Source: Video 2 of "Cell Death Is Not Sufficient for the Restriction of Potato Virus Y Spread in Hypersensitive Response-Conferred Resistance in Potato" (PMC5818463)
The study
The authors inoculate potato leaves with potato virus Y (PVY N605) tagged with GFP and ask how cell death relates to restriction of the virus in the hypersensitive response. They compare cv. Rywal, which carries the resistance gene Ny-1 and forms necrotic lesions on inoculated leaves, with NahG-Rywal, a transgenic line impaired in salicylic acid accumulation.

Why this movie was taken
It is part of the series following individual lesions over a long period in both genotypes. This one shows cv. Rywal; a companion movie shows NahG-Rywal. It is a single-panel colour view of an inoculated leaf; the paper's method for this series is a Dino-Lite digital microscope. No fluorescence is shown, so the GFP-tagged virus itself cannot be seen; colours are those of the leaf. The opening label reads "cv. Rywal, 4 dpi" (days post inoculation). Frame interval, end time and scale are not stated.

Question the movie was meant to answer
What happens over time to the size and appearance of lesions on a cv. Rywal leaf, and do all lesions behave alike?

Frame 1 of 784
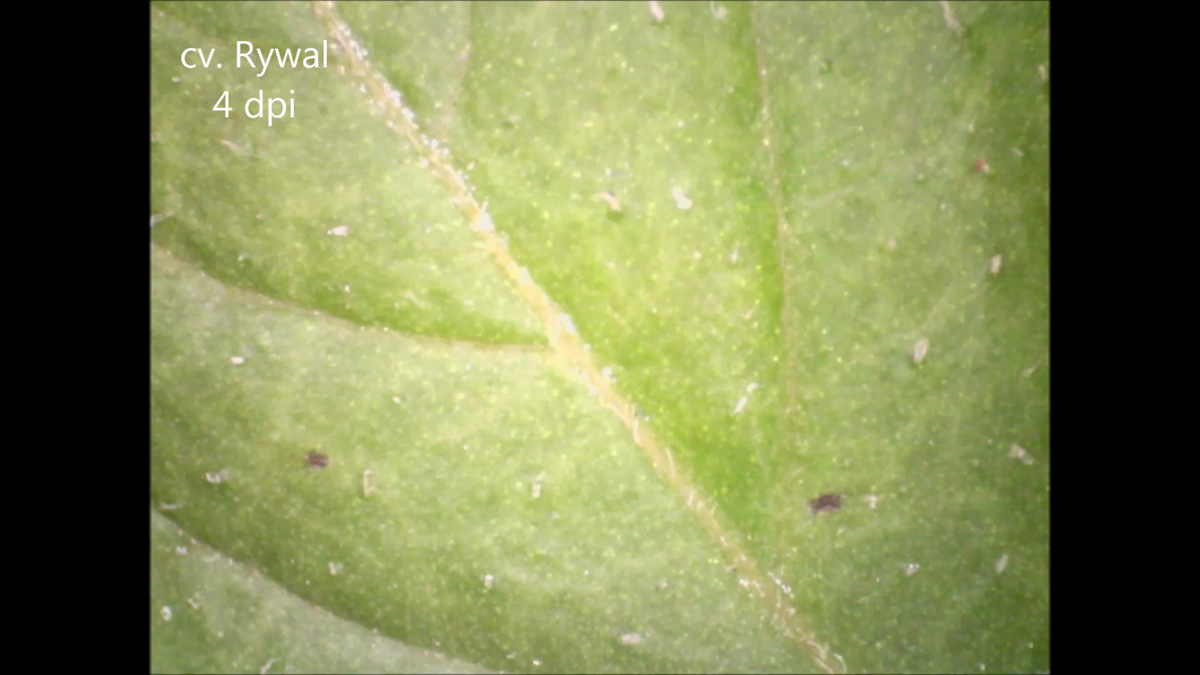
This inoculated Rywal potato leaf is already answering potato virus Y with localised cell death: at 4 dpi two small, dark, irregular patches interrupt otherwise intact blade tissue, one on either side of the main vein. Each is probably a cluster of epidermal and mesophyll cells that collapsed around a separate infection site, their darkness likely coming from oxidised phenolics, though wounding from inoculation could leave similar marks until growth or persistence separates the two.

The virus enters through wounded cells, replicates in their cytoplasm and moves through plasmodesmata to neighbours; reaching the phloem in the veins would let it spread through the plant. In plants carrying Ny-1, recognition of the virus triggers the hypersensitive response, in which salicylic acid signalling, defence gene expression and programmed cell death accompany restriction of the virus. Whether the death itself stops the virus is what the study asks, and without fluorescence here, lesion size reports dead tissue, not where virus is.

Both lesions are still confined to the tissue between veins, with sharp limits and no obvious yellowing halo, and the surrounding chlorophyll-rich mesophyll looks healthy. One frame cannot show whether they are expanding or already arrested, or whether further infection sites remain symptomless.

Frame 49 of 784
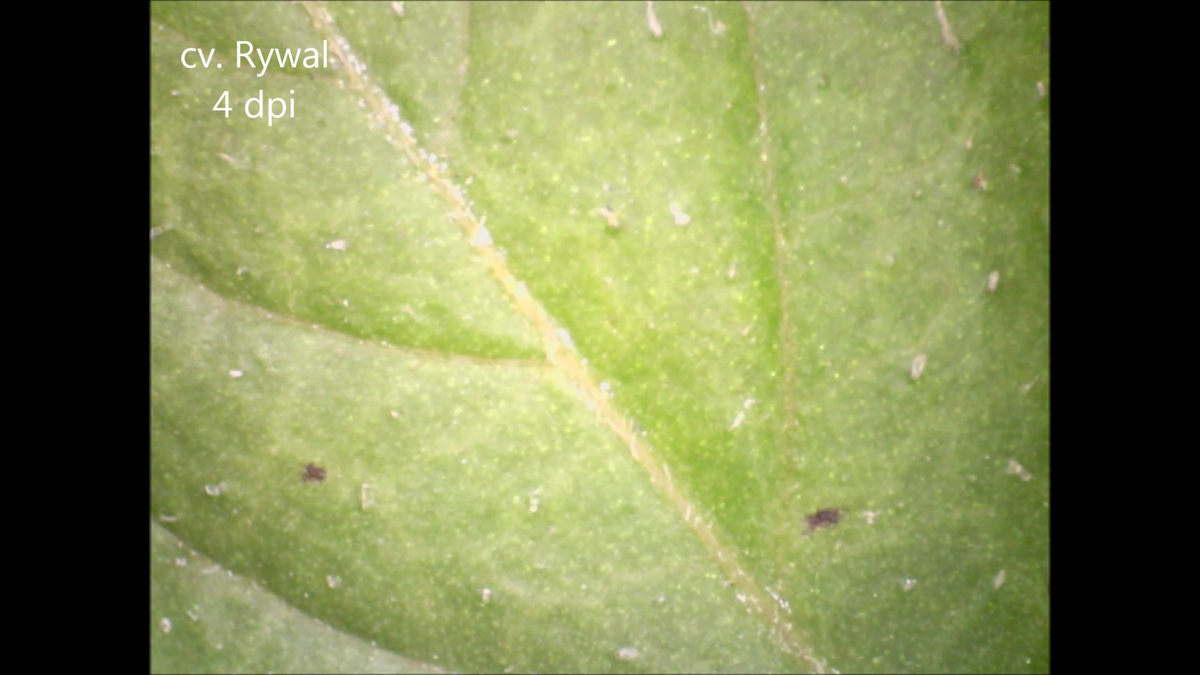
Cell death is already advancing, slowly, at both sites. Under steady light the longer patch nearer the main vein gains about a fifth in dark area and the smaller patch about a third, while neighbouring hairs and veins keep their spacing and the blade only shifts as a unit. Part of this is darkening of patches that started paler, probably as phenolics oxidise in cells that had already collapsed. Both patches also lengthen by roughly a tenth to a fifth, so a few more border cells are probably dying too.

No new lesion appears in the intervening tissue, and the mesophyll around the two patches stays green without a clear yellow halo. Continuing enlargement fits an active infection site better than a simple inoculation wound, which would not be expected to keep spreading days later. Virus could also be moving through living cells beyond the dark margins without showing here.

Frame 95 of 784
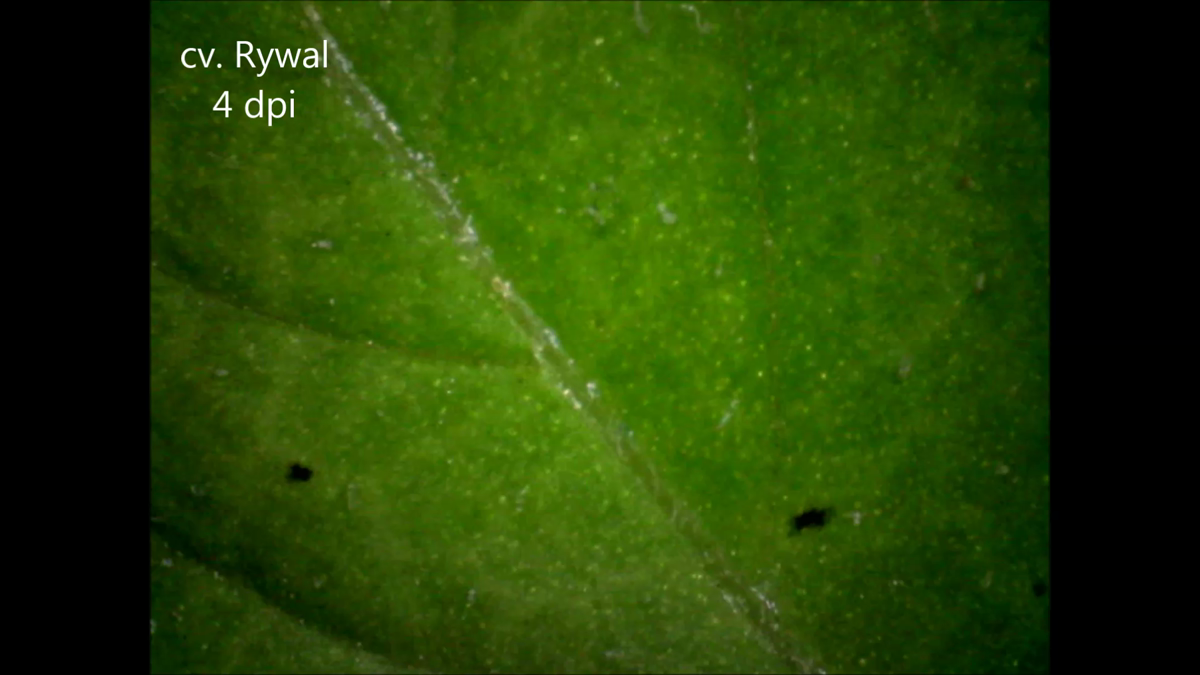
Both lesions keep growing slightly until the lights go off. Under steady light each gains about a tenth in dark area, so border cells are still browning or collapsing a few at a time. Both then turn almost black only because the whole leaf abruptly darkens, probably at the start of the chamber's night, so this last change is not a new burst of phenolic oxidation.

The lesion nearer the main vein looks broader in the dim light, but higher contrast makes partly damaged border cells count as dark, so that sudden broadening cannot be read as growth. The mesophyll between the lesions and the veins shows no new necrosis. A further small dark patch at the far margin of the view, on the same side of the main vein as the longer lesion, could be a third lesion. A sliver of it already showed at the edge in good light, and the leaf has shifted enough to bring more of it into view, so it need not be new.

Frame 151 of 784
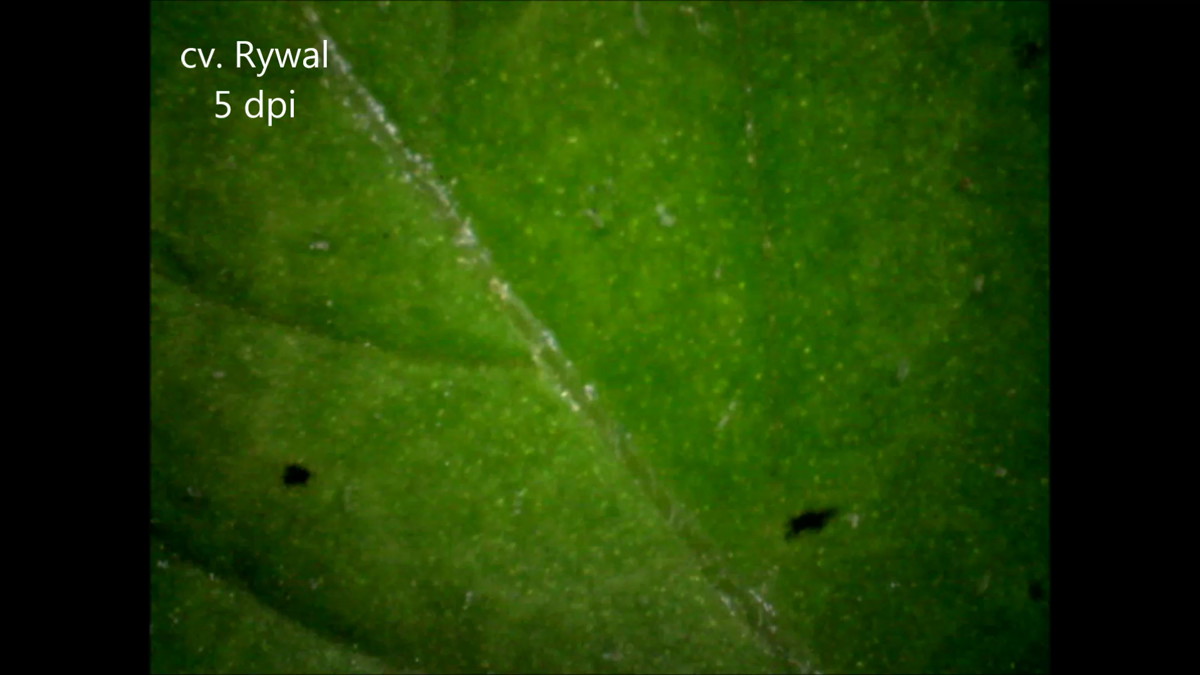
Neighbouring cells are joining the dead patches from the margins, mostly late in this dark period. The lesion nearer the main vein lengthens, chiefly as a tapering tip pointing away from the vein, with a smaller spur at its vein-facing corner. The more distant lesion fills in its notched outline and becomes fuller. Each gains about a quarter in dark area, and the gain is fastest in the last third. Because lighting stayed even, real cell collapse or browning is a better explanation here than at the sudden darkening. The uneven extension probably reflects where infected cells reached the threshold for death.

The label passes to 5 dpi soon after dark; if this is one ordinary night, the interval covers about 8 hours rather than a full day.

On the same side of the main vein as the longer lesion, another dark patch emerges gradually near the edge of the view. The leaf barely moves meanwhile, so drift does not explain it. It is probably a later-developing infection site, and it starts as a diffuse patch rather than a compact spot. The smaller edge patch persists, and the mesophyll between lesions remains green without a clear halo.

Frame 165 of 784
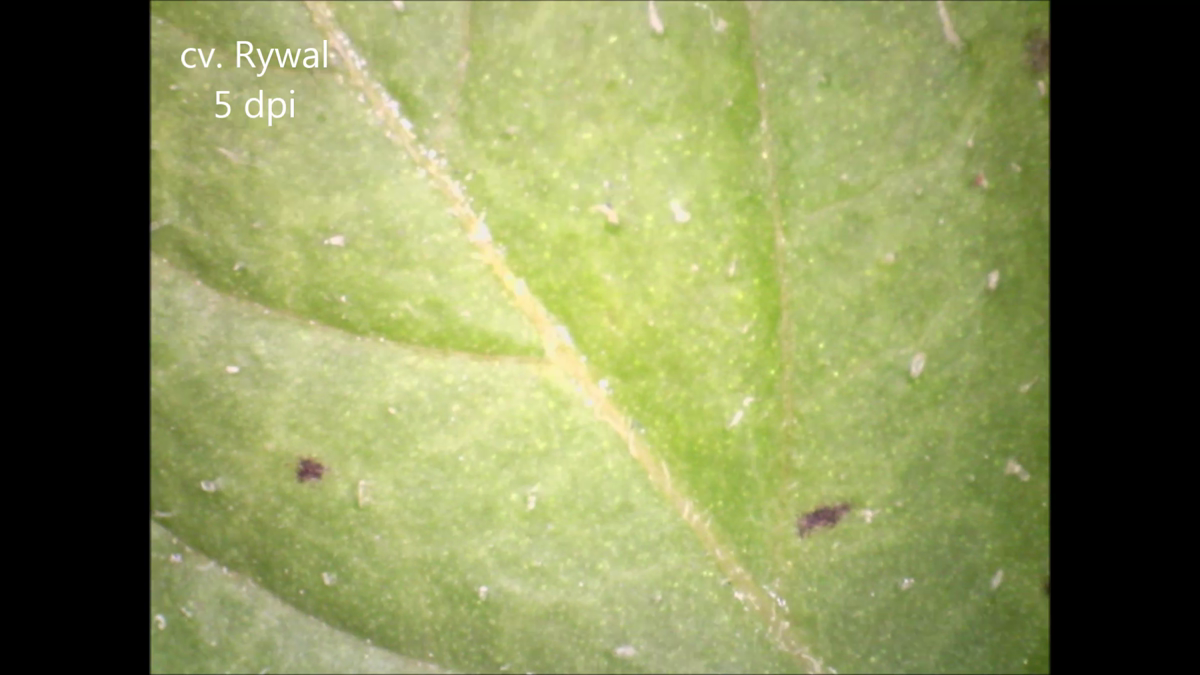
Cell death and browning speed up as the chamber lights come back on. In these first lit frames the longer lesion gains about a quarter in dark area, mainly at its vein-facing end, where pale, ragged tissue browns and fills in, and the lesion across the vein gains about a tenth. The leaf then stays evenly lit, so most of this gain is real, although slight focus settling could add a little. The lesions' first change from near-black to purplish brown came only with the light and is not recovery or pigment loss. The longer lesion keeps its tapered tip in good light, which supports that tip being dead tissue.

Both lesions look mottled, with paler spots among the brown. Collapse and phenolic browning are probably uneven from cell to cell, or between epidermis and the mesophyll beneath.

The diffuse patch at the far upper margin, on the longer lesion's side of the main vein, is also brown under this light, which favours a further lesion over shading. The smaller edge patch has mostly drifted out of view. Tissue between lesions stays green, without a distinct yellow halo.

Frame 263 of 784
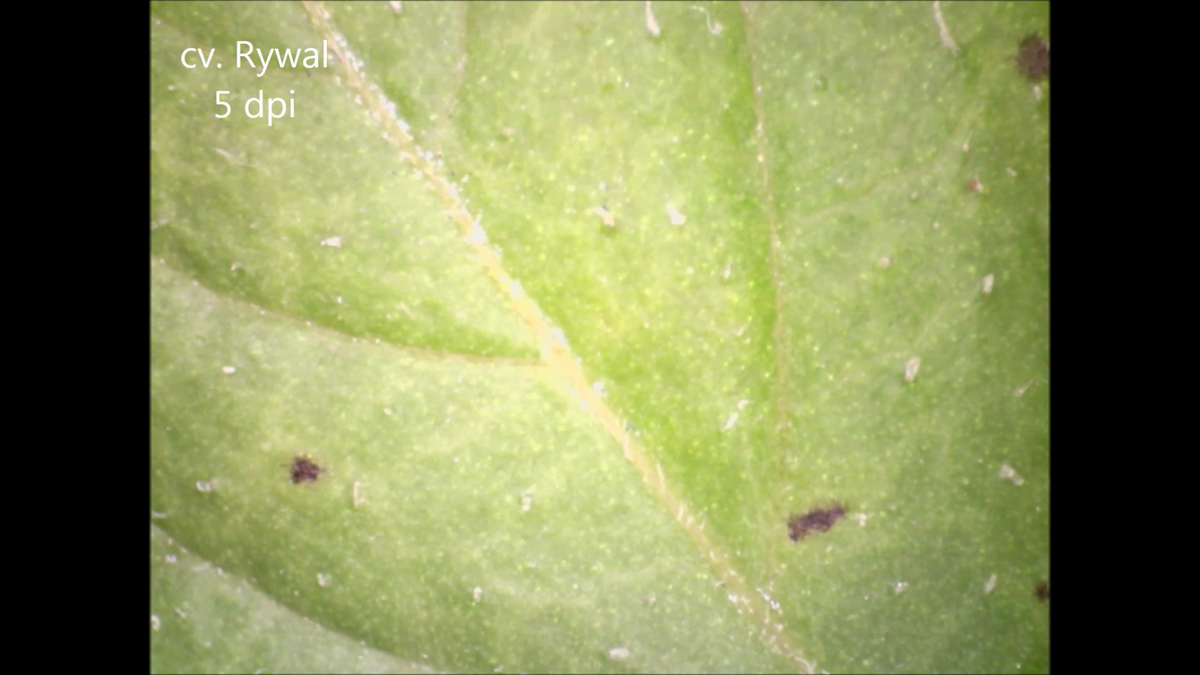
Dying cells are added at the margins of both lesions, quickly at first and then slowly. The lesion nearer the main vein gains nearly half again in dark area, over half of it in the first quarter of the interval. Its vein-facing end goes from ragged to blunt and filled in, while its opposite end barely moves relative to the neighbouring hair. The lesion across the vein gains about a quarter and develops a thin brown fringe with short spurs around a darker core, probably epidermal or mesophyll cells just beginning to collapse.

Lighting stays steady, so the darkening of the mottled patches is best explained by further browning of dead cells, probably through phenolic oxidation, and by collapse of survivors among them.

The far upper lesion roughly doubles in visible dark area, mostly early, as its diffuse patch becomes denser and rounder. This supports an active infection site that became visible later and then caught up fast. The small lower edge patch re-enters largely through leaf drift, so its growth is uncertain. Lesions thus progress out of step, perhaps because virus load or defence timing differs between sites. Intervening mesophyll remains green.

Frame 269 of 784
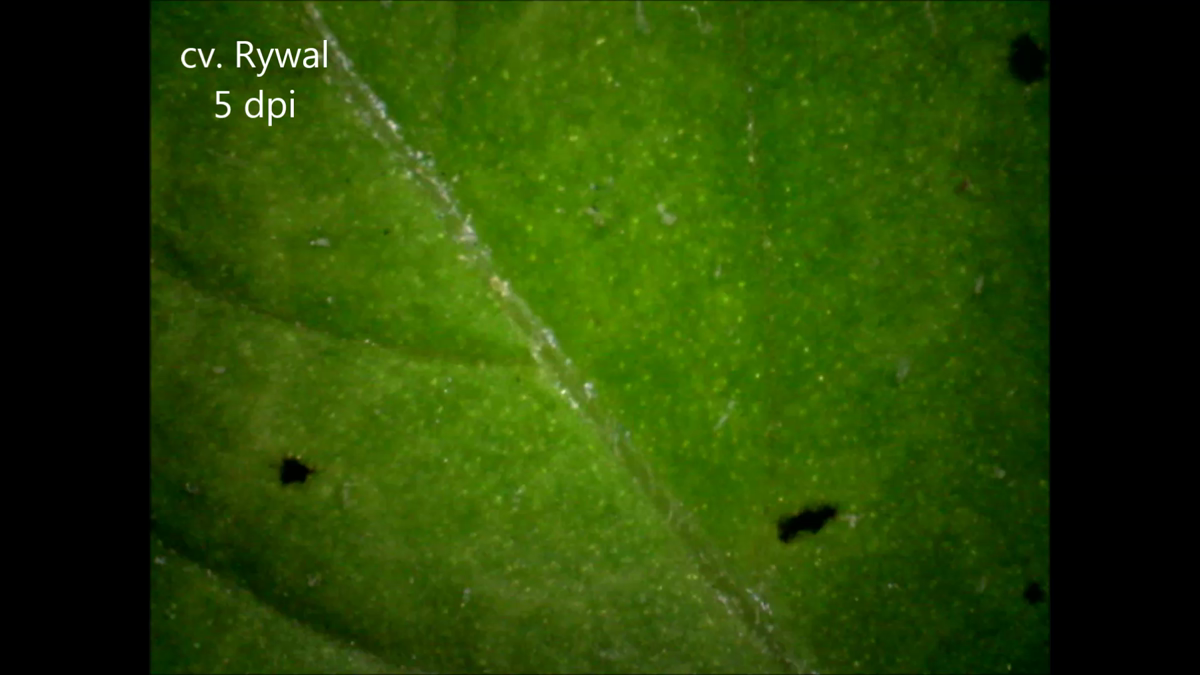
The lesions do not advance here. The chamber most likely enters its second night, because the whole leaf darkens between one frame and the next while the dead patches keep their outlines. Their sudden blackness and solid look come from dim light hiding the mottling and the thin brown fringe, not from a burst of cell death or phenolic oxidation. All the lesions shift together with nearby hairs, which rules out growth on one side; the cause could be a small leaf movement or a camera disturbance.

The lit period lasted about 116 frames, twice the preceding dark one. If this is a 16 h day and 8 h night, frames are probably about 8 minutes apart. The growth of that day, which nearly doubled the dark area of the lesion nearer the main vein and added almost half to the one across it, was therefore spread over some 16 hours and fastest in the morning. Tissue between lesions shows no new necrosis, though faint browning would be hard to see now.

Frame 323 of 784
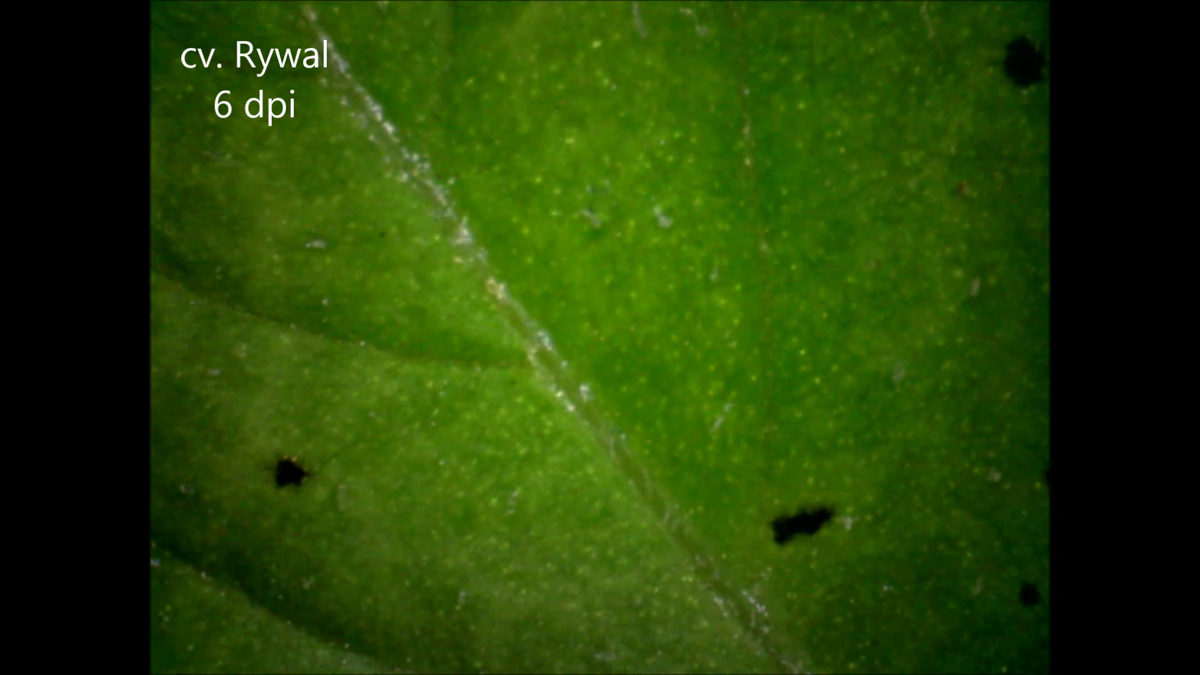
Recruitment of cells into death is slow through most of this night and picks up toward its end. The lesion nearer the main vein gains well under a tenth in dark area, and its blunt vein-facing end and tapered tip persist. The lesion across the vein gains somewhat more, about a seventh, with its spurs becoming clearer. For both, most of the gain falls in the last third of the interval, as in the previous night. The visible parts of the far-side lesions keep nearly the same outlines.

The label reaches 6 dpi soon after dark, and the two nights began about 174 frames apart, supporting roughly 8 minutes per frame; this interval is then about 7 hours. Border cells are thus still crossing the threshold for death, but few at a time, and changes in the thin brown fringe are hidden in dim light.

A dark sliver shows at the view's edge, between the two far-side lesions. It came into view when the leaf shifted at dusk and hardly changes afterwards, so it may be another lesion but need not be new.

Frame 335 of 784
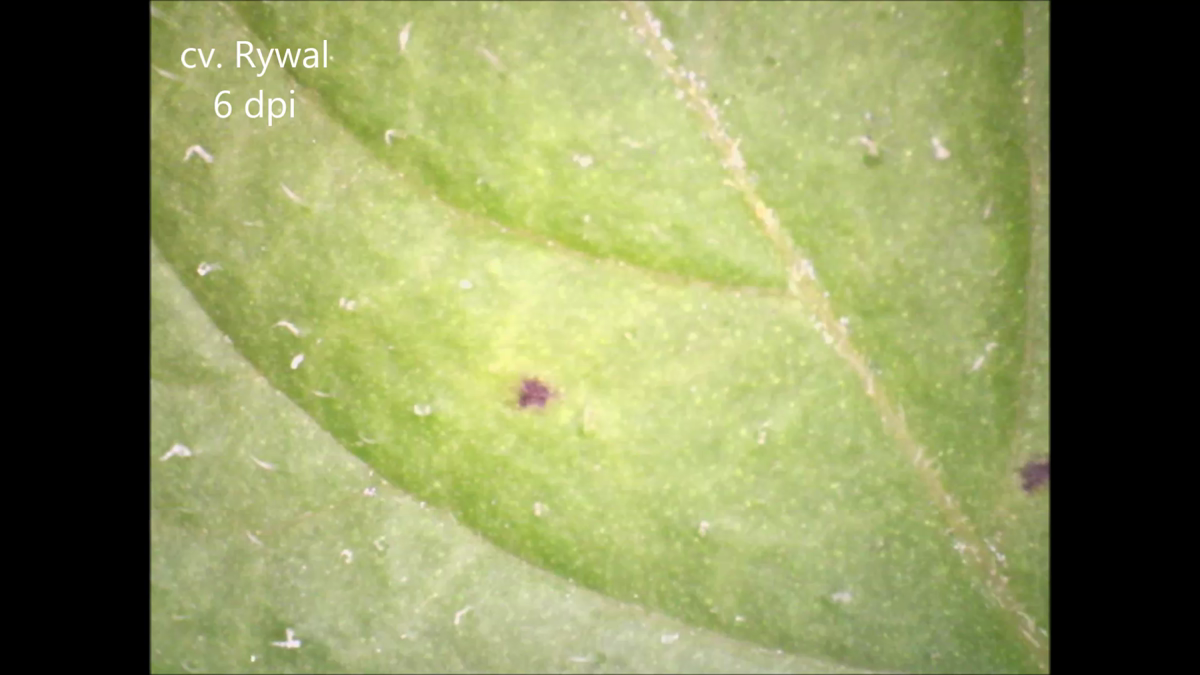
The returning light shows what the night added, roughly a tenth in dark area at each lesion, and growth continues in the first lit hour by about a twentieth. The lesion across the main vein again shows a mottled purple-brown core with a thin brown fringe and short spurs, much as before dark but slightly fuller. The fringe therefore probably marks border cells that are damaged or browning unevenly, with few converting to full collapse during the night. The lesion nearer the main vein keeps its elongated form while it is wholly visible. The dark phase lasted about 55 frames, which fits the proposed 16 h/8 h cycle.

Just before the end, the whole leaf jumps relative to the camera, probably from repositioning or a disturbance rather than growth. The longer lesion is now cut off at the edge and both far-side lesions are lost, so their apparent disappearance is not healing. The yellower mesophyll around the remaining lesion coincides with a shift of the bright zone across the leaf, so it is not evidence of chlorosis.

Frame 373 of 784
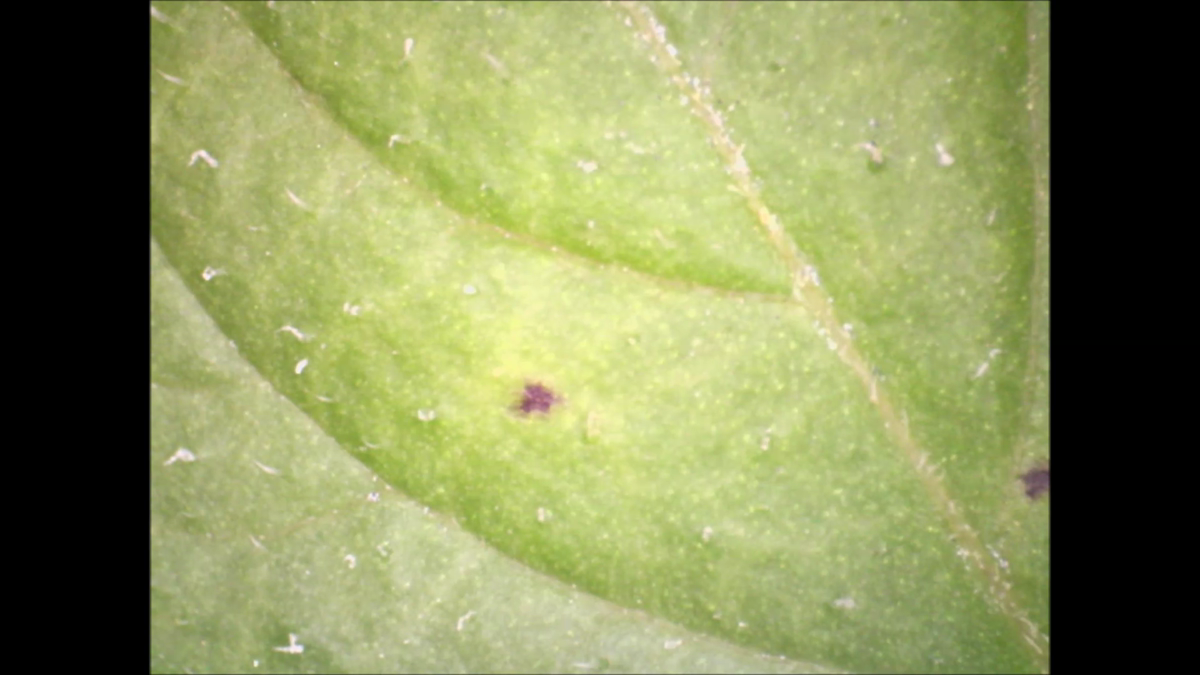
Cell death is advancing at the border of the lesion lying wholly in view. Relative to neighbouring hairs, its brown fringe spreads and darkens, chiefly on the flank away from the main vein, gradually rather than in a burst; the lesion gains about a fifth in dark area and lengthens by a similar fraction. The original lobed core keeps its shape, but streaks beside it are becoming nearly as dark. Lighting is steady, so this is probably real damage to more epidermal or mesophyll cells. If frames are about 8 minutes apart, the change took roughly five hours. Border cells seem to brown or lose chlorophyll before they collapse fully, though browning compounds leaking from dead neighbours could look the same.

The lesion cut off at the view's edge gains a little in its visible part, but how much belongs to growth cannot be told from a partial view. The yellower mesophyll beside the complete lesion persists but neither spreads nor sharpens, so uneven illumination still explains it as well as chlorosis does. No new lesion appears in the intervening tissue.

